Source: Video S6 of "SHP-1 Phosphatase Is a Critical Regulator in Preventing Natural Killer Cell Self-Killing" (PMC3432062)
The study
The authors use lentiviral shRNA to lower the phosphatase SHP-1, which acts downstream of inhibitory receptors, in primary NK cells from C57BL/6NCrl mouse spleen, and test how mature NK cells then function and survive in culture with IL-2.

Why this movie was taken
It is the SHP-1 knockdown condition of a live-imaging set; companion movies show mock-transduced and control-shRNA (shEGFP) NK cells. The cells were puromycin-selected and filmed without added target cells, in buffered salt solution with 10% serum, IL-2 and 7AAD. Single panel: unlabelled cells appear grey in the transmitted-light image; red is 7AAD, a nuclear dye taken up by dying cells. 10X objective, 37°C, up to 5 h. The printed red clock (h:min:s) runs from 0 to 04:59:17; with 293 frames this averages about 61 s per frame, although the paper states one image every 25 s (elsewhere, 4 per minute). No scale bar is given.

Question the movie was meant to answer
How do SHP-1 knockdown NK cells behave alone in culture, do they interact with one another, and does any 7AAD staining appear, in which cells and when?

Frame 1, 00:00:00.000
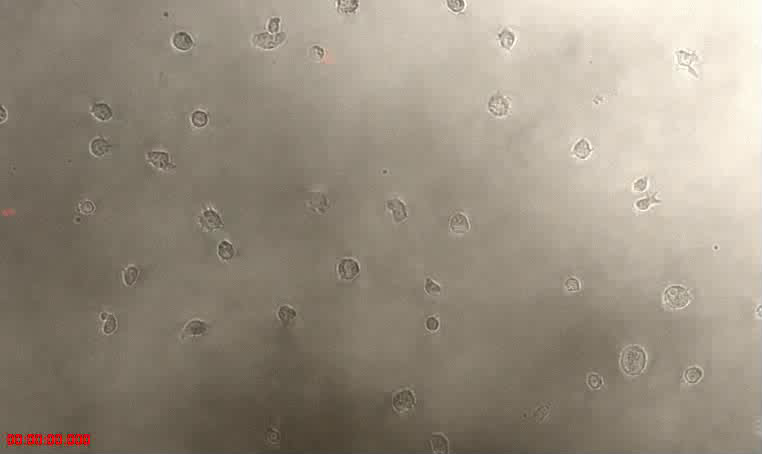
These are mouse NK cells with reduced SHP-1, plated sparsely without targets, so the only cells they can meet are one another. In other work, NK cells crawl, touch neighbours and weigh activating against inhibitory signals at each contact. Inhibitory receptors that bind MHC class I recruit SHP-1, which dephosphorylates activating-pathway proteins such as Vav1 and so stops the cell from committing to perforin and granzyme release. With that brake weakened, NK cells might treat sister NK cells as targets. The movie can test this by showing whether contacts precede 7AAD entry, which reports loss of membrane integrity late in death.

At the start the population is mostly intact: nearly all of the roughly 40 cells exclude 7AAD. Many look activated and probably motile, with ruffled edges, tapered bodies or branched protrusions, while others are round; the large, granular ones are probably IL-2-driven blasts. Most cells stand alone, but a few pairs already touch or nearly touch. Two faint 7AAD spots, one beside a small cell and one at the field's edge, suggest a little death before filming, perhaps from puromycin selection or handling. A single frame cannot show whether the pairs are synapses, chance encounters or recent divisions.

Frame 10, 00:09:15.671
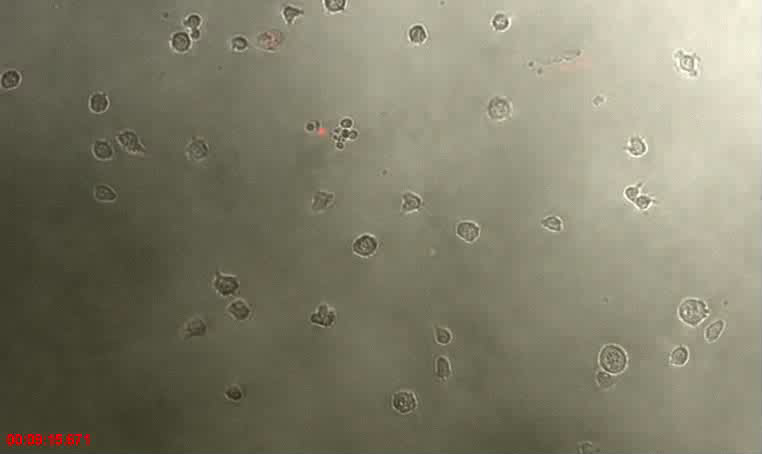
One NK cell of a touching pair has now died. The larger, paler cell in the upper-field pair stays in contact with its neighbour for the first few minutes, takes up faint 7AAD at about four minutes, and is clearly speckled with it by the end. The neighbour excludes the dye and moves about a cell width away. This order of contact, permeability and separation fits fratricide by perforin and granzymes, but the victim was already flat and pale at the start, so it may have been dying when first touched.

Most other cells stay intact and search actively. One on the left crawls four to five cell diameters, and small cells come up against or close to the two large blasts without either becoming 7AAD-positive. Contact alone is therefore not enough for rapid killing.

The fragmented cluster, the bright spots and the red streak are each seen only briefly, so they are probably dead material drifting through. Each spot lies to the same side of its body, which points to a fixed shift of the dye image. The two initial 7AAD spots, which vanished quickly, were probably drifting too and do not mark resident cells.

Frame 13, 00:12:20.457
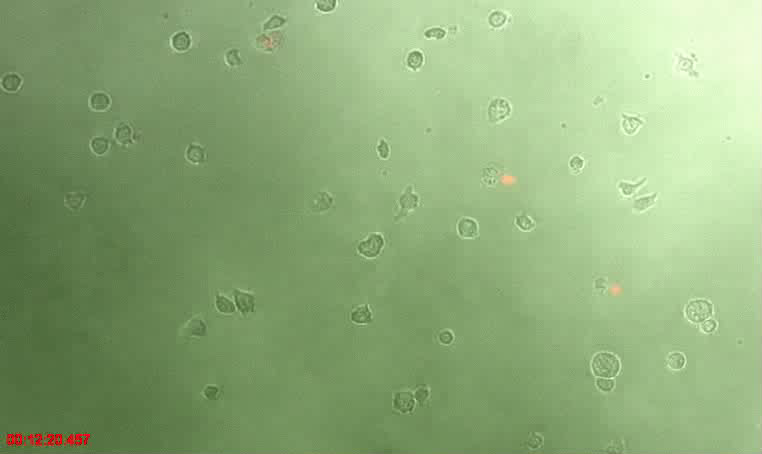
No further resident NK cell becomes 7AAD-positive over these three minutes, while the sister cells keep making and breaking contacts. The first victim stays in place with speckled 7AAD. Its former partner pulls back a little farther, and a second cell, dye-excluding, crawls down to touch the corpse. It arrives after the victim had already lost membrane integrity, so it cannot have caused that loss.

Elsewhere, two cells on the lower left meet and stay together, a small cell settles against one large blast while another remains on the second, and a crawling cell reaches a granular neighbour. The tailed pair separates slightly, with parallel protrusions. None takes up dye, but cytotoxic damage may take longer to show, so these pairs are candidates rather than evidence against killing.

Other 7AAD spots each appear in a single frame, beside a small or granular body but offset from it. They are probably dead cells floating through, supporting the earlier drift reading and not counting as new deaths.

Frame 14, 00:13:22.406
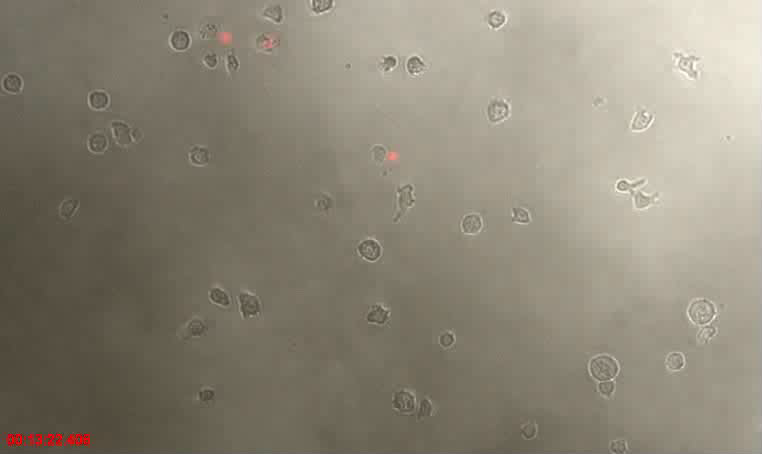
The SHP-1 knockdown cells keep making short, reversible contacts, and no new killing can be established in this minute. The first victim stays in place and holds its 7AAD, while the sister cell that had come to touch it pulls away still dye-free. The lower-left pair also separates with both cells intact, so that contact produced no visible death.

Other contacts persist. Each large blast keeps its small partner, one of them now elongated. In the tailed pair, one body rounds up but keeps its protrusion, and a narrow bridge now seems to join the two cells. Such shape changes probably reflect actin-driven probing.

Two new 7AAD spots sit beside pale bodies, while the earlier spots have vanished along with their bodies. Because each is present for only one frame, drifting dead cells remain the best reading; the constant sideways offset of the dye is an image shift and says nothing about motion. One lies where a small intact cell had been, however; that cell cannot be followed securely, so its death is not excluded.

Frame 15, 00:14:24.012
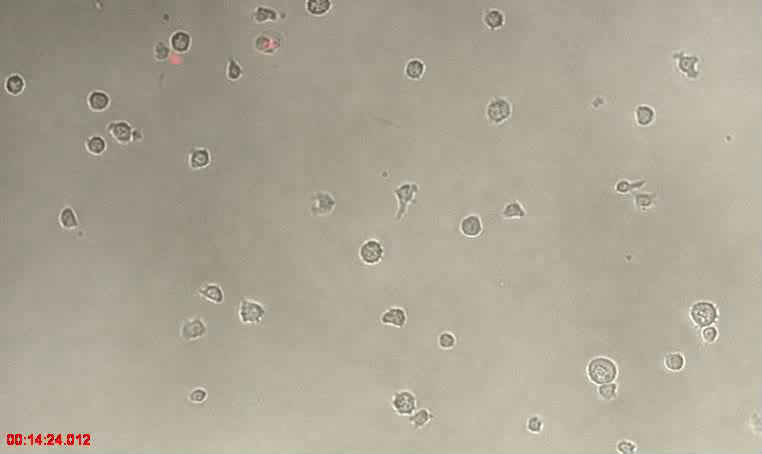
The SHP-1 knockdown cells continue to probe one another and let go, and no resident cell newly takes up 7AAD. In the tailed pair, the narrow bridge is gone and both cells remain dye-free. The upper cell keeps its protrusion while the lower one draws in its angular edges, so the bridge was probably a transient membrane contact, not a lasting synapse.

Other contacts persist: both large blasts keep their small partners, the elongated one now rounded, and the granular cell and its neighbour at the bottom now touch. The first victim remains in place with 7AAD inside.

A pale body with an offset 7AAD spot now lies beside a round cell near the victim, while the mid-field spot and its body have vanished. This fits drifting dead material. Two resident cells, one central and one lower left, look paler and broader; they may be spreading or swelling early in death, but focus also shifted, and both exclude 7AAD.

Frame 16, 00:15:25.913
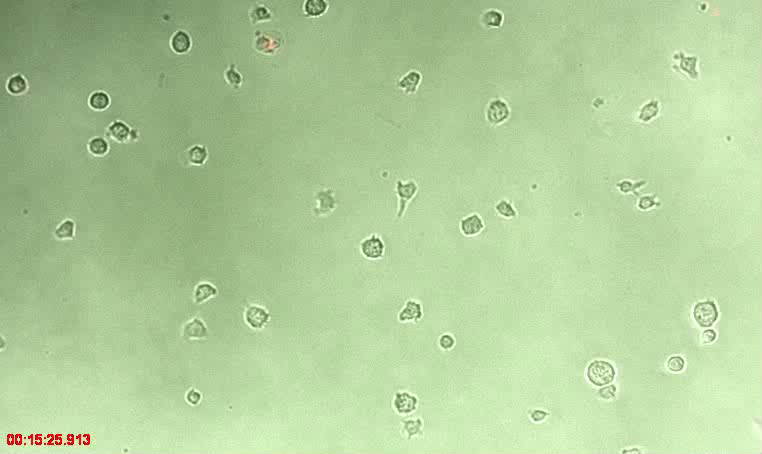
The SHP-1 knockdown cells go on crawling and reshaping, with no new 7AAD uptake in a resident cell. Several round cells become polarized within this minute: one in the upper centre and one on the upper right elongate, and a lower-central cell advances about one body width. Such rapid reversals probably reflect actin remodelling during search, and show that a round shape here need not mean a dying cell.

Both large blasts still hold their small partners without taking up dye. At the bottom, the granular cell's neighbour flattens into a pale, spiky form beside it; this could be spreading or early injury. The two earlier pale cells also stay dye-free, though an overall illumination shift makes paleness a weak guide.

The pale body and 7AAD spot near the victim have gone, leaving the adjacent round cell intact, while a faint new spot lies beside a small body at the upper-right edge. This again favours drifting dead material. The first victim alone clearly retains 7AAD in place.

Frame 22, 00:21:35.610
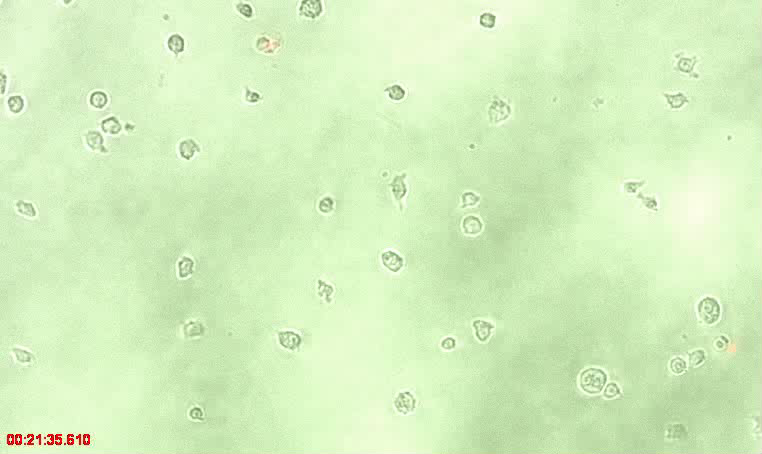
The SHP-1 knockdown cells keep trading partners, and no resident cell takes up 7AAD in these six minutes. The small cell on the right-hand blast elongates, lets go and crawls to a nearby round cell, which it now touches; the blast it had probed for several minutes still excludes dye. The other blast keeps its partner, also unharmed so far. In the centre, one cell crawls onto the edge of a round neighbour, while the lower-central cell passes a small round one and moves on. Weakened SHP-1 signalling therefore does not make every contact rapidly lethal; activating-receptor input or available granules may also limit killing.

The central pale cell has become compact and the spiky cell at the bottom has crawled out of the field, so both were probably spreading, not dying. The tailed pair overlaps, separates and regains its narrow bridge, suggesting a persistent tether or repeated contact rather than the single transient one inferred earlier. The new offset 7AAD spot beside a small body, near the right-hand blast, fits drifting dead material; the first victim keeps its dye.

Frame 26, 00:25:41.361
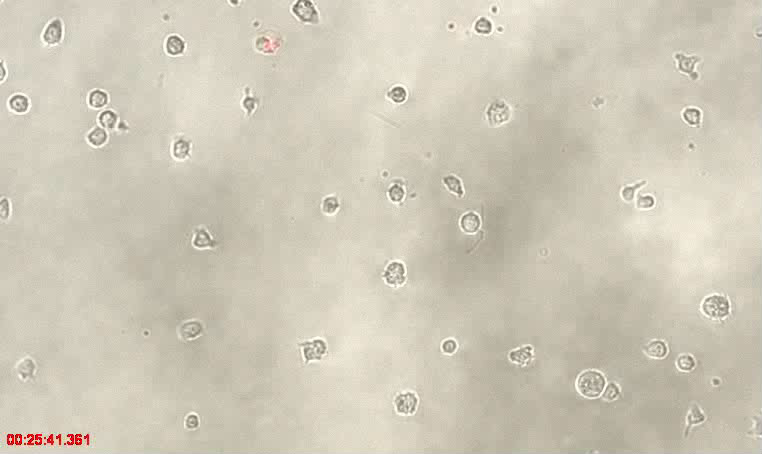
The SHP-1 knockdown cells continue to engage and release one another without a new death: the first victim is still the only resident cell holding 7AAD. Near the right-hand blast, the small cell stays against its round neighbour for about two minutes before they part, both dye-free. The central crawler also leaves its round partner intact, and an elongated cell above them rounds up.

The tailed pair loses its bridge, then the lower cell draws in its extension and both bodies come to lie side by side. Repeated re-engagement now fits better than a lasting tether. On the left, three rounded cells press together, while the left-hand blast still keeps its small partner. These are the contacts to follow, since damage may lag engagement.

At the lower right, a pale, spread cell contracts into a tapered form and moves, so its flattening was reversible, probably actin-driven. The victim's dye looks stronger, but the background shift makes further uptake uncertain.

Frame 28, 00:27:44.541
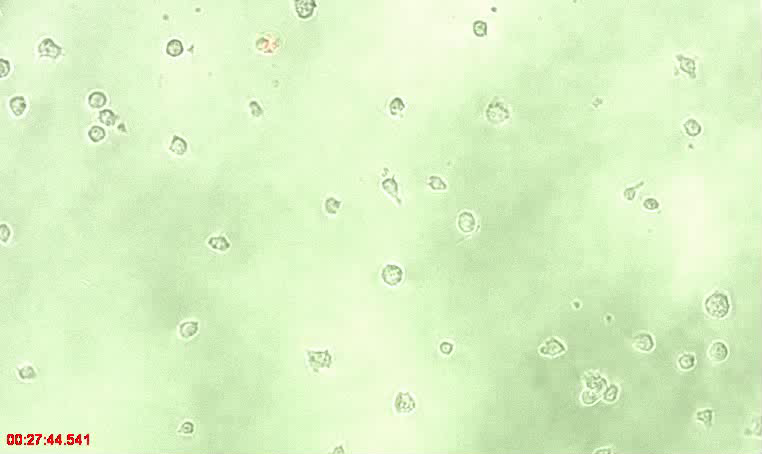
The left-hand blast may now be starting to die beside the small sister cell it has held for many minutes. Its smooth, round outline first becomes irregular, with small bulges at its lower edge. About a minute later, the blast has become a cluster of lobes, while the partner stays compact at its side. Blebbing this fast would fit granzyme-triggered apoptosis, in which caspases activate actomyosin contraction and detach membrane from the cortex. Prolonged contact makes fratricide plausible, but division, spontaneous apoptosis or another cell crawling onto the blast could look similar. No 7AAD is evident in it, so membrane rupture is not shown, although the background shift could hide faint uptake.

Elsewhere, contacts remain harmless so far. The tailed pair separates again and the trio on the left loosens, all dye-free. A central round cell extends a tapered process, and the ruffled cell below it rounds up, consistent with ongoing cytoskeletal remodelling. The first victim is still the only resident cell clearly holding 7AAD.

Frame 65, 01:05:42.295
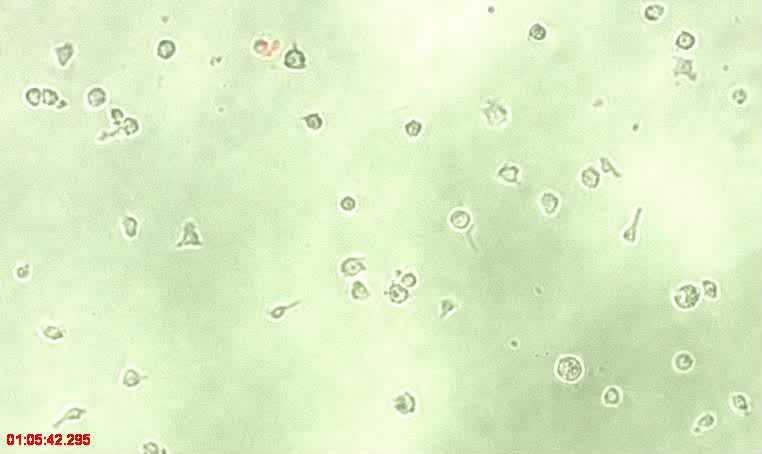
The left-hand blast outlives its convulsion. It blebs vigorously from about 0:27 to 0:44, while its small partner stays attached and a second sister cell touches it briefly around 0:31 to 0:35, then becomes a smooth, round, granular cell again. Reversible cortical contraction fits; membrane repair after a sublethal hit is possible but unmarked. The partner lets go by about 0:57, after roughly 45 minutes of contact. By 1:05 the blast may carry a trace of 7AAD, but the illumination makes this uncertain.

A round cell in the centre also breaks into small lobes between 0:53 and 1:01, then rounds up again by about 1:03, with a small round cell and a bead beside it. No dye enters and no attacker is clear, so lobing alone does not mean death here.

Otherwise, the knockdown cells keep crawling and touching without evident lethality. The right-hand blast is intact beside a small cell, the left-hand group regroups dye-free, and a dark cell has settled beside the first corpse for many minutes unharmed. A small resident fragment at upper right looks faintly 7AAD-positive, probably old debris. After 38 minutes no further resident cell death is secure, so killing looks infrequent.

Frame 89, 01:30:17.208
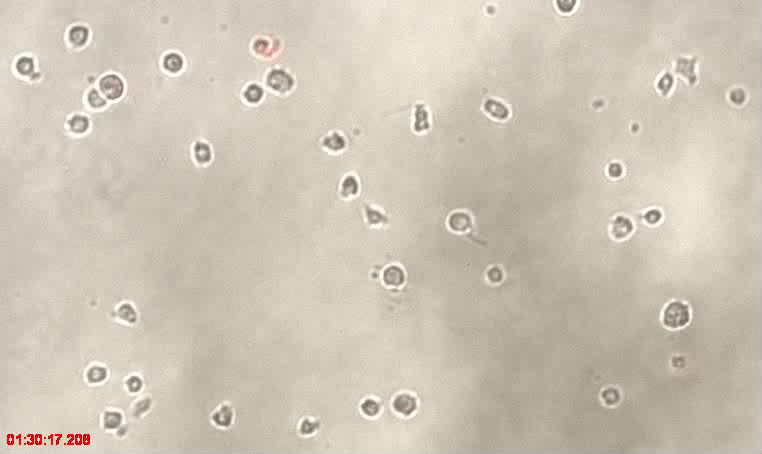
A second resident NK cell now appears to have died, and a third is leaking. The round cell below the right-hand blast shrinks and loses its sharp outline between about 1:06 and 1:13, then holds faint 7AAD in place from about 1:17. Condensation before dye entry fits apoptosis with later membrane leakage. No sister cell is attached as it collapses, so this could be delayed damage from an earlier contact or spontaneous death, perhaps after puromycin selection.

The left-hand blast creeps from its site, then comes loose and is swept some eight of its own diameters in one minute, reaching the upper-left group by about 1:20. Faint 7AAD shows in or beside it at 1:18 and 1:19, before it settles against a sister cell at 1:21, and shows more clearly at 1:26. Its leak therefore began before this new contact. Damage during the earlier long contact and blebbing is a better candidate, though spontaneous leakage is possible. It is still large and round.

Contacts elsewhere remain survivable. In the centre, four crawling cells gather into a touching chain around 1:26 and have separated, dye-free, by 1:30. The corpse's long-term neighbour is intact, as is the central cell that had lobed, with a bead beside it.

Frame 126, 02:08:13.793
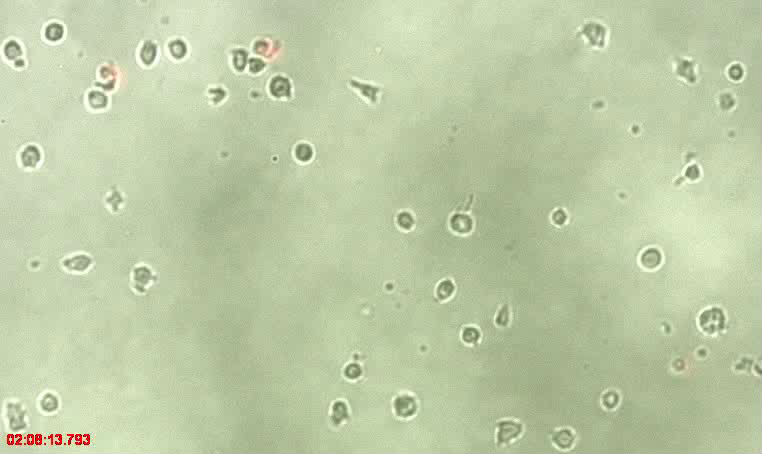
The leaking blast in the upper-left group now dies. Its 7AAD comes and goes at first, then strengthens steadily from about 1:33 while the cell stays large and round. Between 1:51 and 1:53 it collapses within a single minute into a shrunken, irregular, strongly 7AAD-positive body. Limited permeability for half an hour or more, followed by abrupt collapse, would fit pore damage that repair could not contain, but late spontaneous death could look the same. The sister cell beside it is not a strong suspect, because faint dye was present before the two met; it could still have added the final damage. That cell remains against the remnant, dye-free at 2:08, and no granule release is visible.

Death still looks selective. The right-hand blast survives, and cells elsewhere meet, reshape and part intact. Two dye-free cells now press against the first corpse, long after its death, so contact with a corpse does not identify its killer. The central cell that had lobed shifts and then leaves its site, while a bead remains, suggesting the bead was debris.

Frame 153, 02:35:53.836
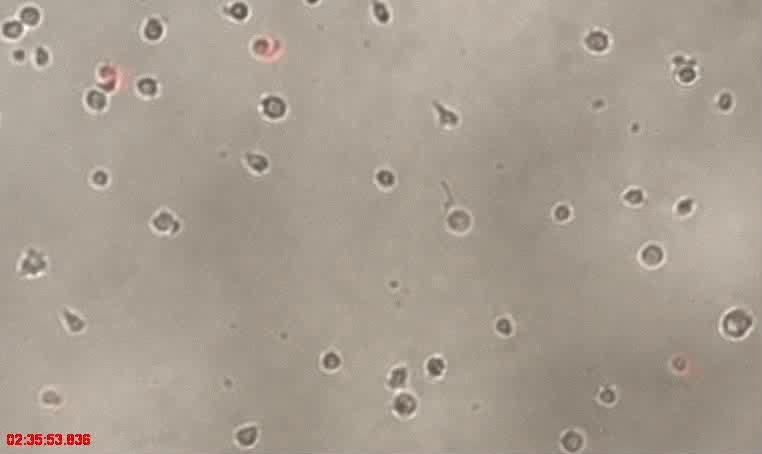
The SHP-1 knockdown cells keep sampling one another, and a possible fourth death is beginning at the lower left. A round cell there is touched by an angular sister cell from about 2:10 to 2:12. It stays round for nearly twenty minutes, then between 2:30 and 2:32 turns pale and flat and loses its sharp edge. The second victim also lost its outline before taking up 7AAD, so this may be delayed damage from a brief contact, but spontaneous death is possible and no dye is clear yet. Near the lower right, the small cell that once held the dead blast blebs around 2:21 to 2:27 with no sister attached, then rounds up dye-free.

Most contacts do no visible harm. At the upper right, a star-shaped cell that has kept its spread form and its place since the start is met by a dark sister cell at 2:15, which then climbs onto it; both exclude dye. The right-hand blast has a small cell at its side at 2:31 and is round and dye-free at 2:35. Visitors to the first corpse leave, and the third victim's companion stays beside it intact.

A central round cell stays put with a thinning, lengthening process, and its body pales; it excludes dye. The brief dye spots fit drifting debris.

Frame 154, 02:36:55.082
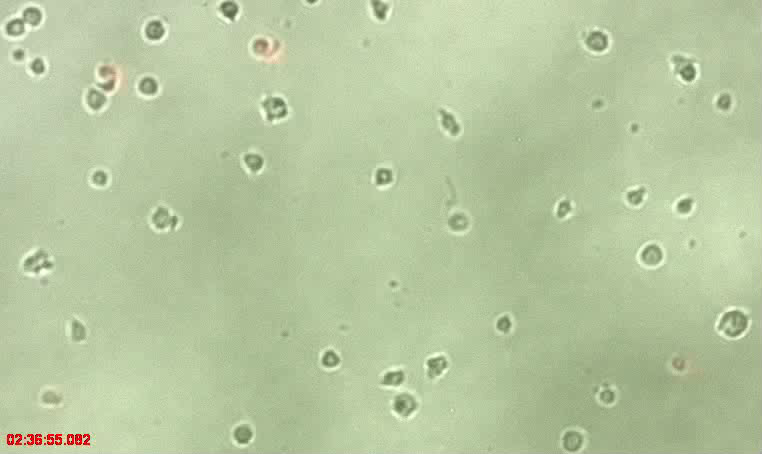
The SHP-1 knockdown cells mainly reshape and crawl over this minute, and no further resident cell clearly takes up 7AAD. Below the first corpse, a smooth, round cell becomes angular and ruffled with no sister cell touching it. A tapered crawler to its right shortens its tail while its body advances slightly, and a round cell in the lower centre becomes irregular. Such fast changes probably reflect actin-driven protrusion and myosin-driven rear retraction, not early death, since similar shapes reversed earlier.

Beside that lower-central cell, an angular cell draws back slightly from its larger round partner, and both exclude dye. In the upper-left corner two round cells press together, both dye-free. The third victim's companion also stays intact against the remnant, and the star-shaped cell still bears the dark sister on top of it.

The lower-left candidate remains pale, flat and immobile without clear dye, so death is still unproven. The stationary central cell keeps its thin process, perhaps a retraction fibre or membrane tether; its fainter look is uncertain because the illumination shifted.

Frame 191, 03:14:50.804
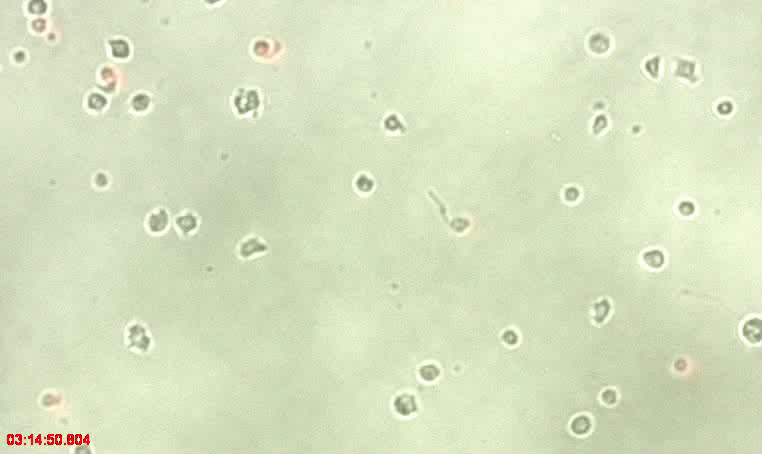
Death has picked up among the SHP-1 knockdown cells, with three more bodies clearly holding 7AAD. The lower-left candidate takes up dye by about 2:40 and keeps it, so its paling did precede membrane failure. This fits delayed damage from the sister cell's brief touch, but spontaneous death fits too. In the upper-left corner, a round cell that had met one sister from about 2:27 and pressed against another from 2:35 to 2:37 collapses within a minute into a small, pale, angular body, which gains 7AAD by about 2:41. The second sister stays beside it, dye-free, at 3:14. That order fits fratricide, though the fast collapse could also end an earlier injury.

The central cell with the thin process shrinks and gains faint 7AAD from about 2:40, with no sister cell attached. Near the lower right, the small cell that blebbed earlier condenses and shows a faint dye halo by 3:14. It once held the dead blast, so an attacker may itself have been injured, but nothing shows how. Unprovoked death remains a real alternative.

Several cells visit the third victim and leave dye-free, and its companion stays intact. The dark sister climbs off the star-shaped cell at about 2:53 after almost forty minutes; both exclude dye, so even prolonged contact need not kill.

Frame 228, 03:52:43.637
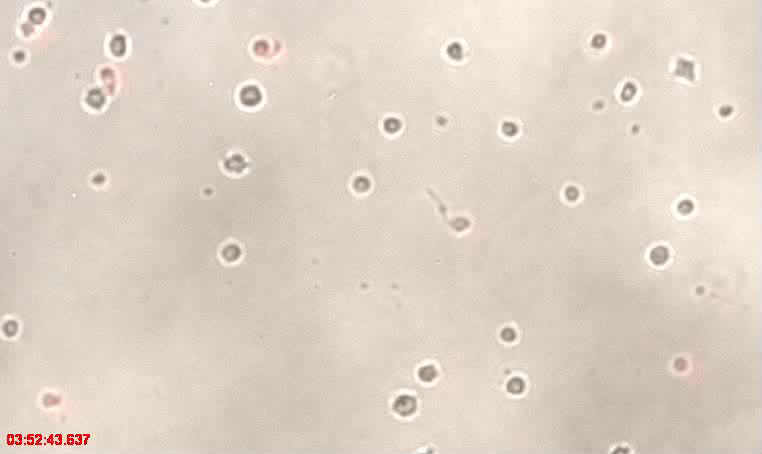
Three more resident NK cells condense in this interval, none with a sister cell attached as it shrinks. The small cell left of centre becomes an angular remnant by about 3:27 and stays put with a faint 7AAD halo; a ruffled sister comes close only after it had begun to shrink. At upper right, a large round cell that had sat still for about an hour pales by 3:16, is a small dark body by 3:34 and shows faint dye by about 3:45. Near the right edge, a long-stationary round cell condenses between 3:30 and 3:38, with at most a trace of dye. Shrinkage before permeability fits apoptosis with secondary leakage, spontaneous or delayed. A small round cell in the lower centre, settled above a larger one, also gains a faint halo.

The large cell below the first corpse breaks into many small lobes around 3:20, then is smooth, round and dye-free by about 3:43. Reversible blebbing is therefore not by itself a sign of death here.

Contacts remain survivable: the third victim's companion stays intact at the remnant, and visitors to the lower-left corpse come and go dye-free. The star-shaped cell stays spread and dye-free. More cells now look rounded, perhaps reflecting less active searching.

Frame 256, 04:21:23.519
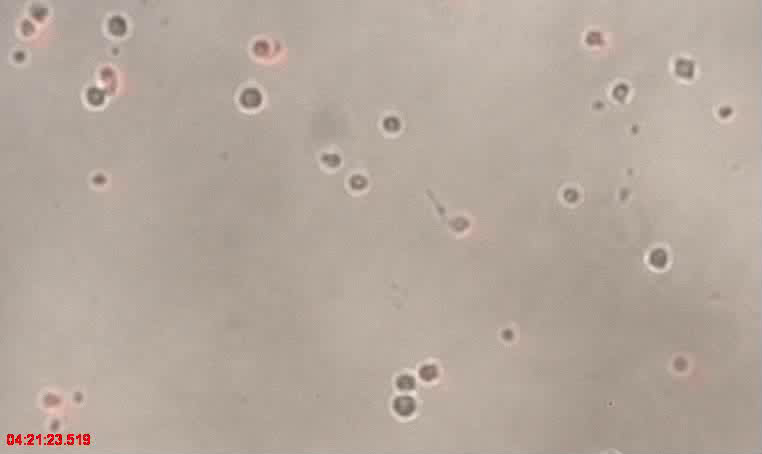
Death continues among the SHP-1 knockdown cells, again mostly away from contacts. A small round cell in the lower centre shrinks within one minute at about 3:57 and gains a faint 7AAD halo soon after; its nearest neighbour lies some three cell widths away and never touches it. The two condensed cells at upper right and near the right edge hold more dye by 4:21, so their shrinkage was early death, probably apoptosis with secondary leakage.

The group of three in the lower centre is not intact. Its outer small member already carried faint dye and is clearly 7AAD-positive by about 4:10, while the crawling cell that joined around 4:05 and the large member stay dye-free. The dye came before the newcomer's touch, so that cell did not start the death, and it sits beside the dying cell unharmed.

Other contacts remain survivable. One cell crawls across the centre, touches a round sister from about 4:12 and separates dye-free by 4:19. The third victim's companion stays intact, and the star-shaped cell draws in its corners without dye. A right-hand cell becomes lobed, then leaves its site, as do several others; crawling or detachment could explain these losses, so they cannot be counted as deaths.

